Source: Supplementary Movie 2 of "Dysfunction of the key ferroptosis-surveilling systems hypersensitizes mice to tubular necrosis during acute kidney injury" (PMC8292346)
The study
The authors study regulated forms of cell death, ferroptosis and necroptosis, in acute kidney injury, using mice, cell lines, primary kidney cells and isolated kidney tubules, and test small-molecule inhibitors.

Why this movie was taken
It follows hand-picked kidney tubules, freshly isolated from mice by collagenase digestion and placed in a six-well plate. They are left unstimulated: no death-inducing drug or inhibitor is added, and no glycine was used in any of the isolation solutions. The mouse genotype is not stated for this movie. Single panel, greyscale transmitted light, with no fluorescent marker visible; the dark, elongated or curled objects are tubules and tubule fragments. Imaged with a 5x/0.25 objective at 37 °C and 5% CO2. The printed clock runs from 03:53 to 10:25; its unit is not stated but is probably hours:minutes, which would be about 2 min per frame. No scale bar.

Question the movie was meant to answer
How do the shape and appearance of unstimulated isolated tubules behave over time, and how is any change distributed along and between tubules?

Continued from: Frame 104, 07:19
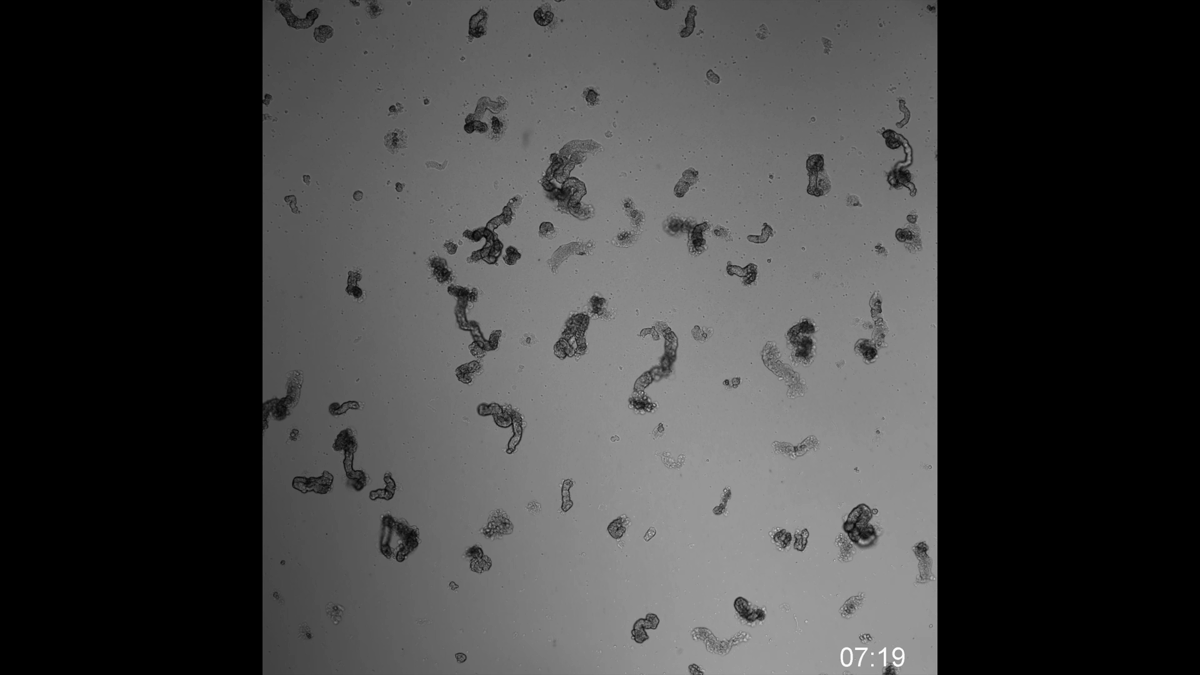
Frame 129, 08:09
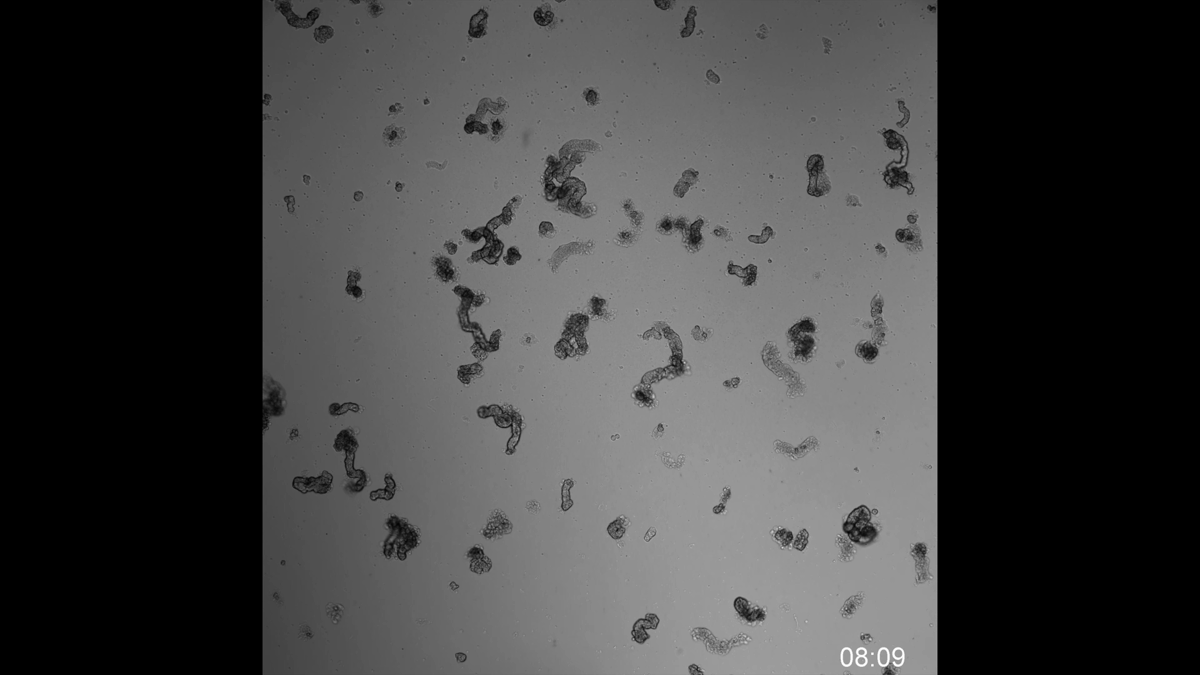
Damage is now visible at the last dense stretch of the C-shaped tubule, as a separate site rather than a front arriving from either pale end. The tubule folds into a sharp elbow as its lower arm swings outward, and rounded blebs around the elbow become clear by 08:09. Cells there are probably swelling or detaching, perhaps helped by strain at the bend, although blurred blebs suggest the middle is also coming into focus and the injury may have started earlier. Its upper arm remains a continuous wall. The rosette at its lower end compacts.

The former horseshoe-shaped tubule folds further. Its damaged side is a ragged, dark clump fringed with blebs, and its smooth-walled arm looks foreshortened but can still be followed as a pair of parallel walls. Compaction here accompanies breakdown of one side only, which fits shortening of the injured arm without proving contraction.

In the large branched cluster, the dark, thin branch that had kept a wall becomes knobbly and gains blebs along its outer side, so new epithelium is still being injured late. Pale ghosts barely change, fitting cell remnants held by a persistent basement membrane. The smaller lower-left tubules mostly stay dense and smooth-walled.

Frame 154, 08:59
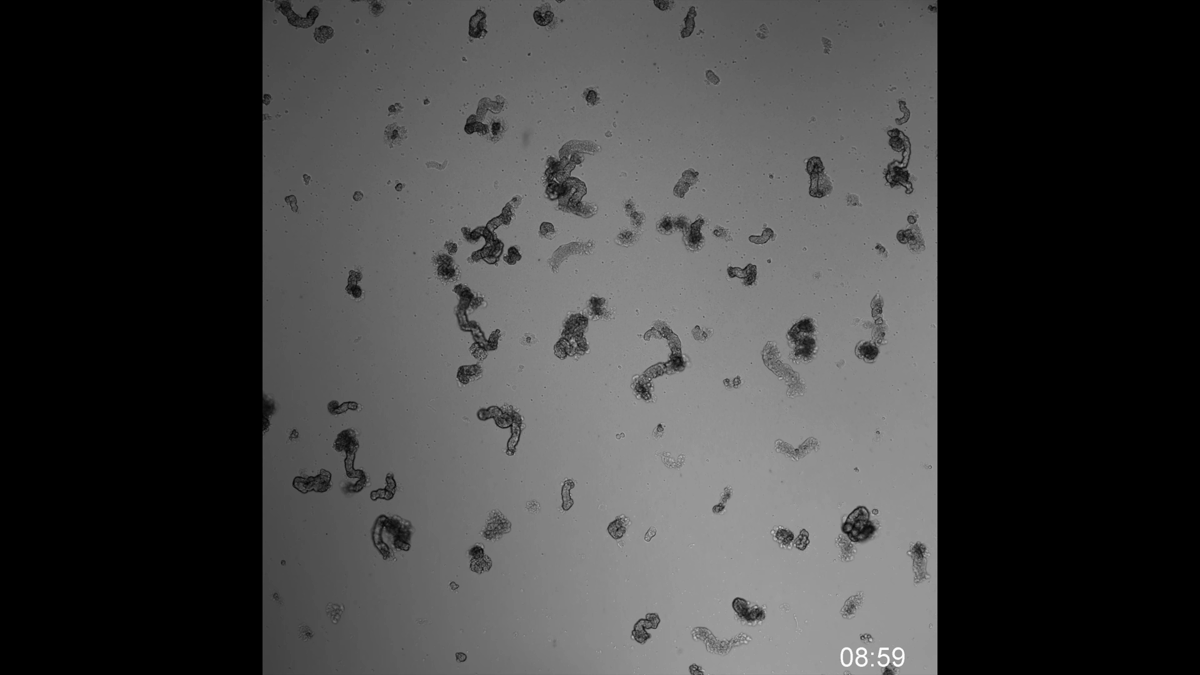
Epithelial breakdown has slowed, and the main visible change is mechanical. The former horseshoe-shaped tubule reopens from about 08:17, and by 08:59 one arm shows a continuous, sharply bounded wall, while the other remains dark and fringed with blebs. Because closing is reversible, part of it was probably folding or tilting, and damage is confined to one part of the tubule, as in other mixed tubules.

Loss has not stopped everywhere. In the large branched cluster, the thin branch that was knobbly at 08:09 becomes a lumpy, dark strand with a poorly defined wall by 08:59, probably as its cells bleb and detach, though it also moves against its neighbours. In the C-shaped tubule, the rosette at the lower end loosens and pales, probably as cells lose contents or detach, though it also shifts position. The elbow stays dark and blebbed, and the upper arm keeps its wall, so no front visibly crosses the remaining epithelium.

The smaller lower-left tubules still hold smooth walls beside long-damaged ones. This persistence suggests that surviving cells tolerate the shared stress better, although transmitted light cannot prove they are alive.

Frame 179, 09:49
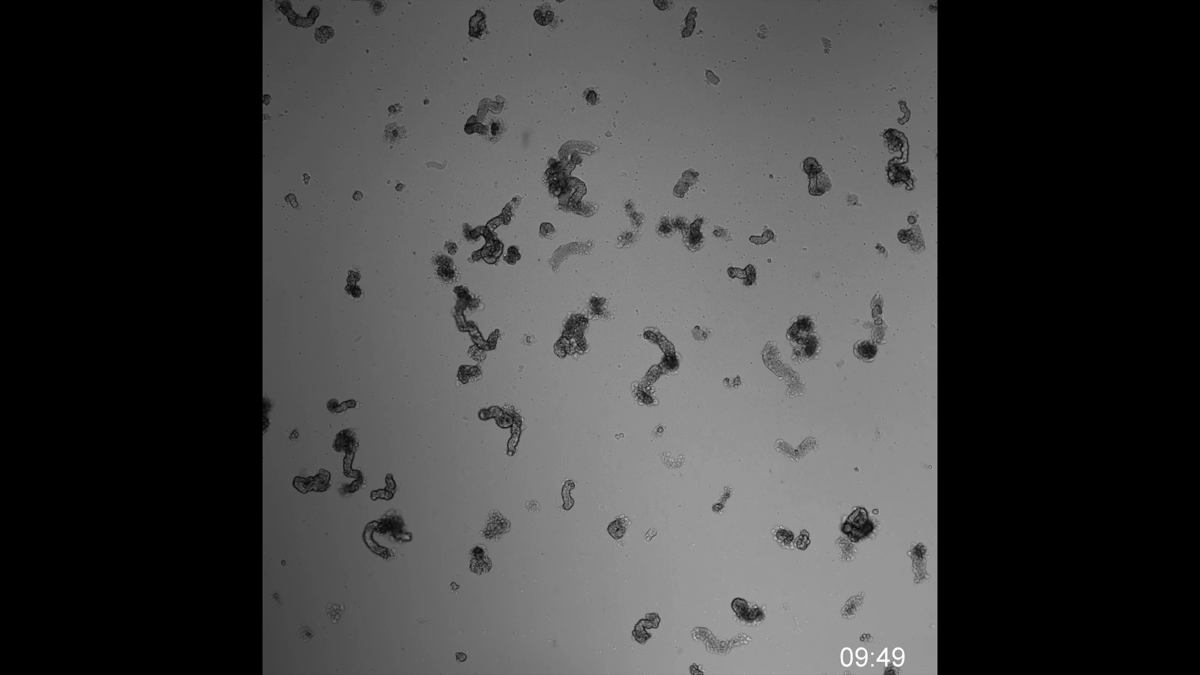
One more stretch loses its form while most of the preparation holds. In the large branched cluster, the thin branch compacts into a dark clump fringed with blebs by about 09:31, probably as its cells detach and pile up, with folding possibly adding to the density. It darkens and clumps instead of fading to a ghost, so breakdown does not always end in paling.

The end of the C-shaped tubule's upper arm also changes. The small, thin tubule that came against its pale tip had stayed attached as a hook, and between about 09:33 and 09:41 this joined end straightens and looks darker, with a sharp wall. Dead cells would not be expected to regain cytoplasm, so the darker end probably reflects the attached tubule overlying the pale tip, or the end tilting, rather than recovery. Blebs remain along the arm and at the elbow.

The former horseshoe-shaped tubule opens further: its walled arm swings outward, and a second walled end emerges beside the dark clump, so epithelium persists on both sides of the damaged stretch. The ghosts do not recover density, the small lower-left tubules keep smooth walls, and no front advances between tubules.

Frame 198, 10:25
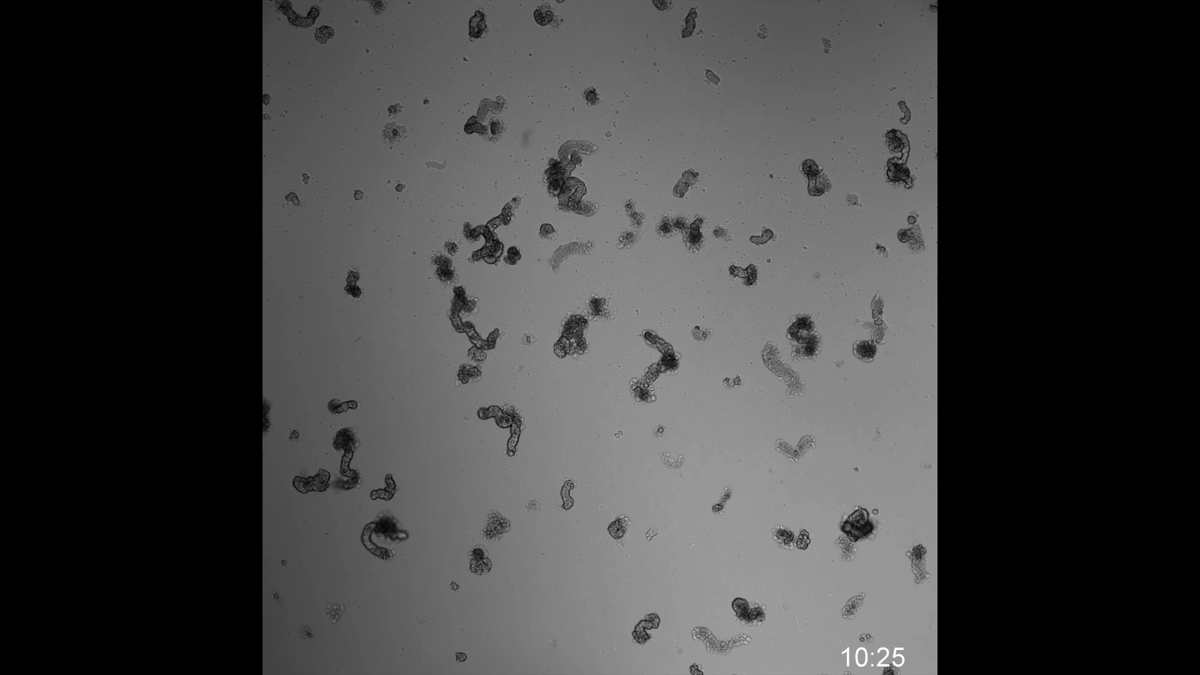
The preparation has nearly reached a standstill: ghosts stay pale, and many dense tubules keep their walls to the end of the movie. The C-shaped tubule changes modestly, its lower end carrying more distinct rounded blebs by 10:25, probably as already injured cells swell or detach. Its upper arm keeps a sharp wall, so this late blebbing does not visibly spread along the epithelium. The walled end of the former horseshoe-shaped tubule blurs, more likely tilting out of focus than dying.

Over the whole record, isolation stress without any added inducer was enough to break down many tubules. Adjoining cells often failed nearly together over a long stretch, and the loss then stopped at a sharp border with dense cells of the same tubule, while separate tubules beside it persisted. That fits death passing quickly between joined cells, but also a vulnerability shared within one segment of the nephron. Lipid peroxidation is a plausible driver given the study, but establishing ferroptosis would need an inhibitor or a peroxidation reporter, and confirming survival would need a viability dye.

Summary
Each tubule is a sleeve of joined epithelial cells around a lumen, supported by a basement membrane. Most thick pieces are probably proximal tubule, dependent on oxidative metabolism and vulnerable once cut off from blood supply. At 03:53 many had dense, sharp walls. Several first grew denser, perhaps as cells swelled into the lumen, then blebbed and paled, probably from membrane failure and leakage. Most paling fell between 04:11 and 06:01. The short, thick tubule beside the S-shaped one paled from its ends inward and was mostly a ghost by about 05:09; the V-shaped tubule near the bottom broke down over about half an hour from 05:09. Ghosts kept their outline, probably held by basement membrane, and never regained their original density. After about 06:35 loss slowed, with blebbing and clumping in the hooked tubule, the C-shaped tubule and a branch of the large cluster. Opening and closing of the horseshoe-shaped tubule was partly folding. Small lower-left tubules kept walls to 10:25, though transmitted light cannot prove survival.

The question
The movie answers this partly. Unstimulated tubules bend, compact, bleb and, in many cases, become pale ghosts or dark blebbed clumps. Along a tubule, loss is often near-synchronous over one stretch and stops at a sharp border: the upper arm of the square tubule at upper left loses half its density between about 04:15 and 04:29 while the next limb stays dense until about 05:47. The rod-shaped tubule reaches half density along its whole length between 04:53 and 05:09, with no clear direction. In other pieces loss starts at free ends, as in the short, thick tubule, both ends of the C-shaped one and the short tubule near the lower right edge. Between tubules, timing is uneven: intact-looking ones persist at 10:25 near ghosts, and no front crosses between separate pieces. The authors call this spontaneous synchronized regulated necrosis; the movie shows synchrony within stretches more than across the preparation. In the same study's companion movie of RSL3-treated tubular cells, SYTOX-positive death likewise appears first at the margins of the cell sheet. Fast spread between joined cells, shared vulnerability of a segment and torn-end injury all remain possible. Frames about two minutes apart, overlap and tilting obscure direction, and greyscale cannot identify ferroptosis.

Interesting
1. Breakdown stops at borders, sometimes for more than an hour. In the square tubule the second limb pales only from about 05:47, and the piece beyond the lower corner stays dark to 10:25; the short tubule near the lower right edge keeps a dark end beside a pale stretch from about 04:37. A segment boundary or resistant cells might halt spread. Moderate to high confidence in the pattern, low in the cause; test with segment markers and a live peroxidation reporter.

2. Damaged tubules end in two forms: pale, outline-keeping ghosts, or dark, compact, blebbed clumps, as in the S-shaped tubule and the thin branch of the large cluster. These may be different death modes, stages or segments, though folding contributes. Low to moderate confidence; test with a membrane-permeability dye, caspase reporter and ferroptosis or necroptosis inhibitors.

3. Thin tubules shorten early without paling. The one left of the lower-right cell cluster loses over a third of its span by 04:49 and pushes out material at its lower end; the one beside the cluster loses nearly half, but also folds on itself. Actomyosin contraction or elastic recoil after isolation could explain this. Moderate confidence in shortening; test with blebbistatin and three-dimensional imaging.

